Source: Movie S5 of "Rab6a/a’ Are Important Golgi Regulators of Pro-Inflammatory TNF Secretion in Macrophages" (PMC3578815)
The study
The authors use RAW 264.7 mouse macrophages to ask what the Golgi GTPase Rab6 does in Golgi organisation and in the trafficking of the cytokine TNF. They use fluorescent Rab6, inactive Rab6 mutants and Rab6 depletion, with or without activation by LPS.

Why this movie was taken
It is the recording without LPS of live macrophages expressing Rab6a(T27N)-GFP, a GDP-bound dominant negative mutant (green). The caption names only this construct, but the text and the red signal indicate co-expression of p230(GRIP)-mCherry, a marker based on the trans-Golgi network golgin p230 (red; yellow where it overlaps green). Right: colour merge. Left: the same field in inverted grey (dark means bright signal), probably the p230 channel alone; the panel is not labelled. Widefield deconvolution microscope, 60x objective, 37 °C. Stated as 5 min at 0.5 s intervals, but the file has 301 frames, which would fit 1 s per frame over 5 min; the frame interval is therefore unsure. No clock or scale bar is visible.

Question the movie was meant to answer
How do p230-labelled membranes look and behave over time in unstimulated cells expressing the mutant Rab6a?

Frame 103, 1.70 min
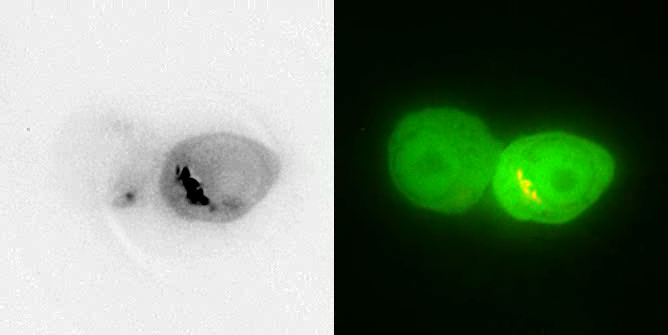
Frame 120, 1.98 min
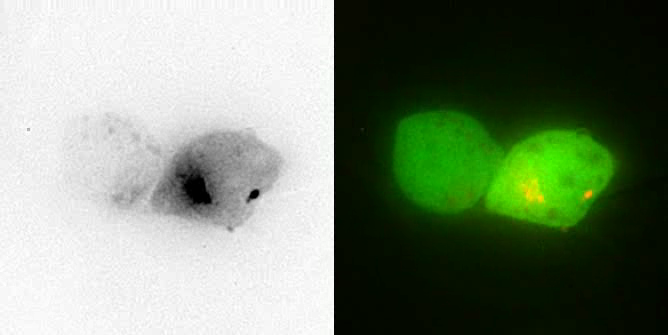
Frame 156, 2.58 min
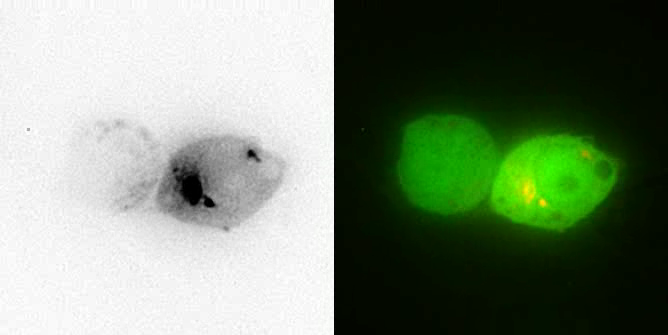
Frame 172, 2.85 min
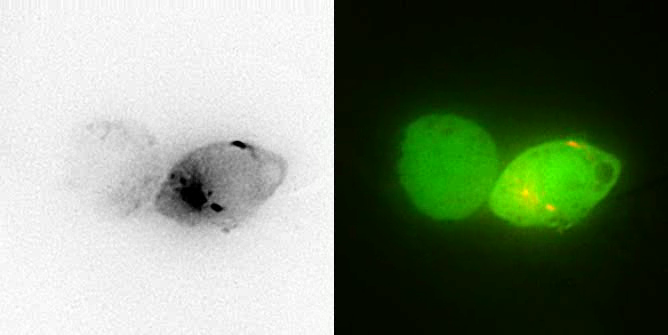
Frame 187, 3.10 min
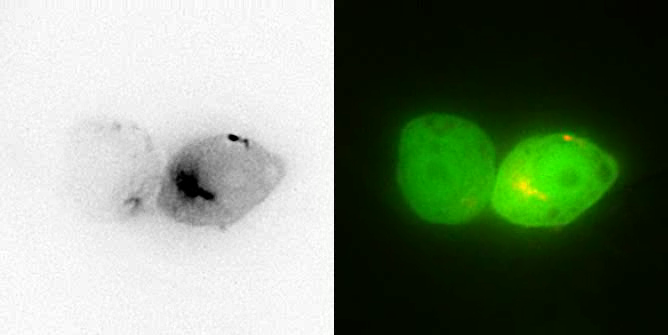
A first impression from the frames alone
A large p230 body travels stop-and-go around the nucleus while dominant negative Rab6a is expressed. Frames show a dense p230 body away from the TGN by frame 120. It creeps along the nuclear margin, makes a fast run at about frames 141-146, stalls near the vacuole, grows a tail and moves on under the margin. It is larger than a typical small vesicle would look. Inference: a motor-driven carrier can move with inactive Rab6 present, through residual endogenous Rab6, Rab6a' or Rab6-independent motor adaptors. The strand along the nuclear margin at about frames 106-117 suggests origin from the TGN lower arm. The focal plane changed before the body became clear, so its origin was not caught. The body could also be a displaced TGN fragment or an endosome.

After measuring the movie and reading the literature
Golgi-derived body leaves despite inactive Rab6a
In one macrophage carrying an inactive form of the Golgi switch Rab6a, a large piece of Golgi-marker membrane, apparently joined to the Golgi by a thin strand at first, separates and travels about 14 µm around the nucleus to the cell edge, although the paper says such release is inhibited.

Rab6 is thought to help membrane carriers pinch off the trans-Golgi network (TGN). The source paper says inactive Rab6a(T27N) makes p230 tubules rarer and inhibits their fission and release, citing this movie. One event in one cell does not fit an absolute reading of that sentence.

The limits come first. The movie is a single plane without microtubule, motor, cargo or endosome label. Cause and carrier identity are therefore untested, and a membrane link lying out of plane cannot be excluded.

The first reader's observation holds. A bright p230 body, about 1.3 by 2.1 µm (red half-maximum width), moves from the lower nuclear margin past the vacuole to the upper cell margin: 64 px net, ~14 µm, ~137 degrees of arc in frames 114-183. It creeps, runs ~5 µm in six frames, stalls for about twenty, grows a tail and moves on. Cell and debris move far less. Speed is uncertain twofold because the frame interval is, and the fastest step partly reflects a shape and focus change.

Its origin, which the reader thought missed, is partly visible. In frames 104-113 a strand joins the lower TGN tip to the body, above all 60 control paths in each of seven frames tested. At 114 a gap opens, reaching 36 px by 120; the TGN stub shortens while the tail travels with the body. This suggests fission. Against it, focus was changing, the body was dim before 114, faint signal remained in the gap in some frames, and the stub seemed to lengthen again after 120. I give fission 0.65. Later the tail separates as a smaller piece, and the main body stays near the margin to the end with no fusion seen.

Motor transport is a reasonable inference. The authors note that endogenous Rab6 or the other isoform remains in mutant-expressing cells, so the event points to an incomplete block rather than a Rab6-independent route. The body may equally be a displaced TGN fragment.

No comparable large body was seen in the four other movies sampled (0 of 4). Smaller rods, released or apparently detached, appear twice in S6, the other T27N movie, and free rods appear in control S1. The paper prints the body in Fig 7D without comment and Fig 7C contains no T27N counts. Published work already links Rab6 loss to delay rather than complete block. This is a modest single-cell exception: notable if "inhibited" means stopped, ordinary if it means reduced.

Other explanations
1. Focus effect: the body was already separate above or below the plane and the strand merely lay between, or a link persists out of plane. For: focus change at ~112-118, body dim and defocused before 114, blob near its later position at 95-103, gap contrast not fully at control level, stub rebound. Against: stub and tail both sharp with a gap at 114-116; no link later. About 0.3.
2. Displaced TGN or mini-Golgi fragment rather than a carrier. For: large, TGN-like brightness, parks for ~100 frames with no fusion seen, TGN breaks into lobes nearby. Against: nothing decisive; it overlaps the favoured reading. About 0.4 as identity.
3. Endosome or macropinosome-associated p230. For: passes a vacuole; no marker. Against: filled, not ring-like, apparently linked to the TGN. About 0.1.
4. Golgin overexpression condensate (golgin-245, abstract PMC7589415). Against: drawn-out tail and strand; probe is only the GRIP domain. About 0.05.
5. Whole-cell shape change or drift: too small for 64 px net (cell centroid up to ~7 px, debris range 10.9 px). It may add a few px to individual phases. About 0.02.

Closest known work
Nearest opened: PMC3578815 (source, by keyword): same cells, probes and this very movie; reports reduced p230 carriers and inhibited release with T27N. New here: one large body's strand, gap and ~14 µm journey, measured.
PMC5665954 (opened by keyword): in HeLa, RAB6 carriers leave by fission; blocking KIF20A or Myosin II gives long Golgi-connected tubules; RAB6 vesicles move ~0.9 µm/s, near the run here if frames are 1 s apart. Different cells, marker and perturbation.
PMC6605799 (opened by keyword): RAB6 depletion delays transport of PLAP and total protein to the surface, and RAB6 is needed for proper secretion of cargoes including TNF; no p230 body.
Abstracts only: PMC7710357, PMC4405695, PMC11077774 (motors/adaptors of Rab6 vesicles); PMC4345966 (Rab6 needed for several membrane proteins but not a soluble cargo); PMC7589415 (golgin condensates).

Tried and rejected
Drift and cell movement: measured, too small. Duplicate frames: none. Display effect: the grey panel saturates and its background jumps from ~frame 116, so size came from the red merge channel. Strand as noise: rejected in the 7 linked frames tested (104-107, 110, 112, 113); 108, 109 and 111 had no controls. Two tracking scripts gave no output, replaced by a check. My first draft said the gap lay inside the control range and that both ends withdrew; neither holds fully and both are corrected. Green at the body versus its surroundings is mixed (e.g. 131 v 167 at 143, 181 v 182 at 128), so no claim about T27N on the body. No formal count of carriers per cell in any movie.

